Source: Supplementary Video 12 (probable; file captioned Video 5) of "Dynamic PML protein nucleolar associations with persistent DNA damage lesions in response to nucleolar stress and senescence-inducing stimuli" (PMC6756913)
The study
The authors treat human non-cancerous cells with the topoisomerase II inhibitor doxorubicin, at a dose that induces senescence, and follow how the protein PML associates with nucleoli during treatment and after drug removal.

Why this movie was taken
It probably belongs to the live imaging of single nucleoli after washout. RPE-1 hTERT cells (immortalised human retinal pigment epithelium) stably express EGFP-PML IV (green, PML isoform IV) and RFP-B23 (red, nucleophosmin, a nucleolar marker). In that series, cells had 0.75 µM doxorubicin for 48 h, then washout; sessions covered about 2–15 h and 24–34 h after removal. Small cropped field; left, green and red merged; right, apparently red alone. 38 frames; frame interval, session and scale are not given for this file.

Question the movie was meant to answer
Do the shape and position of the PML signal and of the B23 signal change relative to each other over time, and how?

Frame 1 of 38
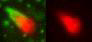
The subject is one nucleolus in an RPE-1 nucleus, together with the PML attached to it. B23 (nucleophosmin) concentrates in the granular component, the outer, liquid-like layer where ribosomal subunits assemble, and exchanges with the nucleoplasm. PML normally builds separate nuclear bodies and mostly stays out of nucleoli. Doxorubicin traps topoisomerase II on DNA and causes breaks; in other work it also disturbs rRNA transcription and segregates nucleolar components, and PML then gathers on the nucleolar surface. After washout, which is probably when this was filmed, transcription can recover, so the movie tests whether the PML structure and the nucleolus stay joined, reshape or separate.

At the start, PML is already firmly associated with the nucleolus. It forms a cone whose narrow, PML-rich tip points away from the nucleolus while its wide end embraces one side of the compact B23 mass, much like the funnel-shaped associations described in this system. B23 is drawn out toward the PML, and a faint extension continues into the cone, so some nucleolar material probably lies within or beneath the PML shell, although blur could add to the overlap. The opposite side of the nucleolus carries little PML. Small PML foci nearby are probably ordinary nuclear bodies.

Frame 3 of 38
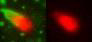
PML and the nucleolus move and turn as one unit, so the attachment holds. The cone swings to a flatter angle, and the long axis of B23 tilts with it. The neighbouring PML foci shift in the same general direction, those beside the cone tip further than those beyond the far end of the nucleolus. This suggests that the nucleus is drifting and probably rotating slightly, rather than PML pulling on the nucleolus, though some local reshaping cannot be excluded.

The B23 mass changes modestly from an angular outline to a smoother oval, consistent with a liquid-like granular component settling under its own surface tension, although a changed viewing angle or focus could do the same. Its faint extension still reaches into the cone. PML now stands out along both flanks of the cone, with weaker B23 signal between them, which strengthens the idea of a PML shell around nucleolar material. Nothing yet indicates separation.

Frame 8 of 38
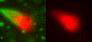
PML and the nucleolus stay joined, while the nucleolar mass is gradually reshaped within that attachment. B23 goes from a tilted oval to a teardrop, blunt and broad at the end away from PML and tapering into the cone. Its faint extension runs a little further toward the PML tip, but the PML–B23 overlap does not grow: the share of B23 signal under PML eases from about 31% to 27%, and the dense B23 begins to gather at the blunt end. The cone therefore seems to hold a thin tongue of nucleolar material rather than draw in more. A liquid-like granular component would round up if free, so a persistent taper suggests a constraint at the PML side, although rotation or a focus shift could also change the profile. The mass is not simply relaxing into a smooth oval.

A small PML focus beside the nucleolus, separate at first, closes the gap and then stays at the B23 edge. It may be docking there or merely overlapping in projection; no fusion is visible. Nothing indicates that PML is detaching.

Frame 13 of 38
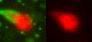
The PML cone still holds the nucleolus, but most of the B23 is gathering into a rounder body with only a slim tail left in the cone. The share of B23 signal lying under PML falls further, to about a fifth, while the total B23 signal hardly changes, so material is probably shifting from the cone into the body. The broad taper narrows gradually, and the extension now runs mainly beneath the upper PML flank. A liquid-like granular component rounding up everywhere except where PML or the material inside the shell anchors it could produce this, although slight rotation could too.

PML briefly resolves into two flanks with weaker signal between them, again favouring a shell, and the upper flank then stays the stronger. A faint PML arc also becomes noticeable along the opposite edge of the nucleolus, either newly gathered PML or a focus coming into view. Most surrounding foci shift the same way as the cone, which suggests nuclear drift, but one moves further and so probably has local mobility. The focus at the B23 edge now sits slightly outside it, so stable docking is unproven. I see no detachment, though the cone tip is cut off by the edge of the field.

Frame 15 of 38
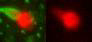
The nucleolus is separating more clearly into a rounded, B23-rich body and a B23-poor portion held within the PML cone. Over these frames the shoulder beside the cone shrinks, so the main mass becomes nearly round while a dim B23 tail persists. The tail now lies between the PML flanks rather than mainly beneath the upper one, which strengthens the picture of a shell around nucleolar material.

This fits a granular component rounding up under surface tension while some B23 stays held in the PML-bound portion. Whether B23 flowed back into the body or the two parts merely turned relative to the viewer cannot be told here, and a small focus change could also sharpen the boundary.

The cone, the nucleolus and most nearby foci shift together, again favouring nuclear drift. The PML rim still touches the rounded body and the tail bridges them, so this is a narrowing of the connection at most, not detachment.

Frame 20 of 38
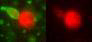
The PML cone is becoming a closed compartment beside the nucleolus. Its wide end, which opened onto the B23 body, narrows gradually and then, in the last two frames, gains a PML rim along the side facing that body, leaving an oval shell with a short, PML-rich stalk. Weak B23 persists inside, so the shell probably encloses nucleolar material that is being set apart from the main granular component.

The main body stays round, and its B23 link to the enclosed portion thins to about half its width without vanishing. Only about a ninth of the B23 signal now lies under PML, while total B23 is unchanged, so the granular component has probably drained largely out of the PML region, although turning or a focus shift could contribute. On the opposite edge of the nucleolus a small PML patch brightens to the level of nearby foci, so PML is no longer confined to the cone side; it may be a second contact or a body touching in projection.

In live imaging of doxorubicin-treated cells of this line, PML funnels give rise to separate nucleolus-derived PML structures beside reactivated nucleoli (PMC11466457); this may be an early stage, but transcription is not measured here. The shell still abuts the nucleolus, so partial separation, not release, is the safest reading.

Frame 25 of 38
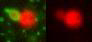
The PML compartment is rounding up around its own small B23-containing core while staying pressed against the nucleolus. The elongated shell shortens, its PML-rich stalk draws in toward the nucleolus more than nearby PML foci shift, and PML now surrounds the core more completely: the rim facing the nucleolus strengthens steadily and is clearest in the last two frames, with a PML-poor centre behind it. Inside, B23 changes gradually from a faint streak to a more compact, brighter lobe beside the main body.

A droplet-like portion of nucleolar material relaxing inside a PML shell would look like this. The B23 link to the main body stops thinning and grows somewhat stronger, and the share of B23 under PML recovers from about 11% to 16%. Some B23 may therefore have entered or returned to the lobe, besides being condensed as the shell shrinks, but the closer approach of shell and body, rotation or refocusing could also brighten it.

The PML patch on the opposite edge of the nucleolus persists at first and dims by the end of these frames. The shell is better closed in its PML outline, yet B23 still bridges the two parts or overlaps them in projection, so release has not occurred.

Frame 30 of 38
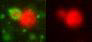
The PML compartment is absorbing its stalk and becoming a compact shell that still sits against the nucleolus. The PML-rich tip draws in steadily, further than the neighbouring focus shifts, and ends as a thick cap on the side away from the B23 body. This is probably the shell relaxing toward a droplet shape with its PML spread unevenly, although tilting of the stalk out of the focal plane could shorten it too. Some nearby PML foci enlarge and blur, so focus or depth is changing.

The shell keeps its B23 core. The lobe becomes slightly denser as the shell shrinks, but the amount of B23 in it does not clearly increase, so compaction explains it better than continued entry. The PML rim facing the nucleolus persists in every frame and only softens a little, so the shell shows no sign of reopening; B23 signal crossing it in the merged view is probably overlap or a bridge. On the opposite edge of the nucleolus, PML is now a compact focus just outside the B23 body, no longer an arc along it. The granular component stays round, and partitioning has stopped short of release.

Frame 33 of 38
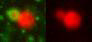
The PML compartment is settling into a small, nearly round shell around a central B23 core, still pressed against the nucleolus. From frame 31 to 33 its angular outline softens, and PML forms a more even ring with a B23-rich centre. The remnant of the stalk persists as a blunt bulge on the side away from the nucleolus. An enclosed droplet relaxing under surface tension, inside a PML coat that is still uneven, would probably look like this.

The B23 lobe brightens modestly in the last two frames, while the main granular component keeps its round shape and size. B23 could be concentrating in the shell or entering it, but a focus shift is as likely, because some PML foci sharpen while others fade. B23 signal still runs between the two parts, so they remain connected or overlap in projection.

The shell, nucleolus and nearest foci drift together with no widening gap, so the compartment has become better defined without being released.

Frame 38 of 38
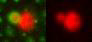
The PML compartment completes its rounding and ends as a nearly spherical shell around a B23-containing core, still docked on the nucleolus. The blunt remnant of its stalk is gone by about frame 35, and the shell keeps its round outline afterwards, as expected if enclosed, liquid-like material has relaxed inside a PML coat. PML stays heavier on the side away from the nucleolus.

The B23 lobe varies a little in peak brightness but keeps roughly the density it had reached by frame 33, with just under a fifth of the B23 signal lying under PML, and ends as a more distinct knob. Its B23 therefore looks retained rather than drained or still accumulating. B23 still bridges to the main body, or overlaps it in projection. Shell and nucleolus drift together without a gap, while a small PML focus on the far side comes closer to the nucleolar edge without visible fusion.

Over the whole movie, PML goes from an open cone to a round shell holding some B23, while the granular component rounds up: a probable step toward a separate nucleolus-derived structure, with no release seen.

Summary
In this nucleus, PML and the nucleolus act as two joined compartments that sort nucleolar material between them. B23 marks the granular component, which behaves like a liquid. In other work, doxorubicin disturbs rRNA transcription and PML gathers around nucleolar caps (PMC11466457). Times are frame numbers, because the interval is unknown.

At frame 1, PML forms an open cone gripping one side of the nucleolus, with B23 drawn out into it. By frame 8, B23 is a teardrop tapering into the cone. Over frames 13–15, most B23 gathers into a rounder body, leaving a dim tail between the PML flanks. By frame 20, PML encloses weak B23 in an oval shell with a stalk. Up to then the share of B23 signal under PML falls from about 31% to 11% while total B23 stays constant, so material probably moves into the main body. Over frames 21–30 the shell closes on the nucleolar side, shortens and largely absorbs its stalk; by about frame 35 it is round. At frame 38 it still abuts the nucleolus around a distinct B23 core. This fits partial partitioning as transcription recovers, when funnels are known to become nucleolus-derived PML structures (PMC11466457), but transcription was not measured.

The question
Yes, both signals change shape, in a linked way. PML goes from an open cone overlapping the drawn-out B23 (frames 1–8) to a shell beside it (frame 20), then to a compact, round shell (frames 30–38). B23 goes from angular and tapered to a round main body with a small lobe inside the shell. PML therefore stops embracing the main body and sits beside it, while the two drift together without a gap.

The movie answers the question clearly for shape and relative position, but only partly for separation. B23 still bridges or overlaps the two parts, and rotation or focus changes cannot be excluded. How fast this happens cannot be told.

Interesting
1. The enclosed B23 is weak at frame 20 but forms a distinct lobe by frame 38. Its amount rises modestly just after frame 20 and then stays nearly flat while the shell shrinks, so compaction probably explains most of the later brightening. Confidence is moderate, because blur from the nearby body adds signal. Enclosure need not be final: in Supplementary Video 6 a round PML shell loses its B23 core and collapses beside the nucleolus. Photobleaching the lobe, with z-stacks, would show whether B23 exchanges across the boundary.

2. The pointed PML tip, cut off by the field edge in frames 3–20, draws in from then on and disappears by about frame 35. The PML signal in the whole structure falls by about half between frames 1 and 38, so PML may also be leaving, though bleaching and focus contribute. Something, perhaps chromatin or rDNA, may hold the tip under tension and then let go. The retraction is fairly certain, the anchor is a guess. DNA labelling, rDNA FISH and laser cutting of the stalk could test it.

3. PML coats the B23-poor portion and leaves most of the main body bare, apart from a small patch that strengthens on the opposite edge (about frames 10–23) and is later a separate focus. In fixed cells of this line after doxorubicin, such PML structures enclose rDNA with double-strand breaks, apart from the active nucleolus (PMC11466457), so the shell here may hold damaged rDNA. The pattern is clear, the content untested in this cell. Staining for rDNA, UBF and γH2AX, with nascent RNA labelling, would help, and would show whether the second patch marks another rDNA locus.

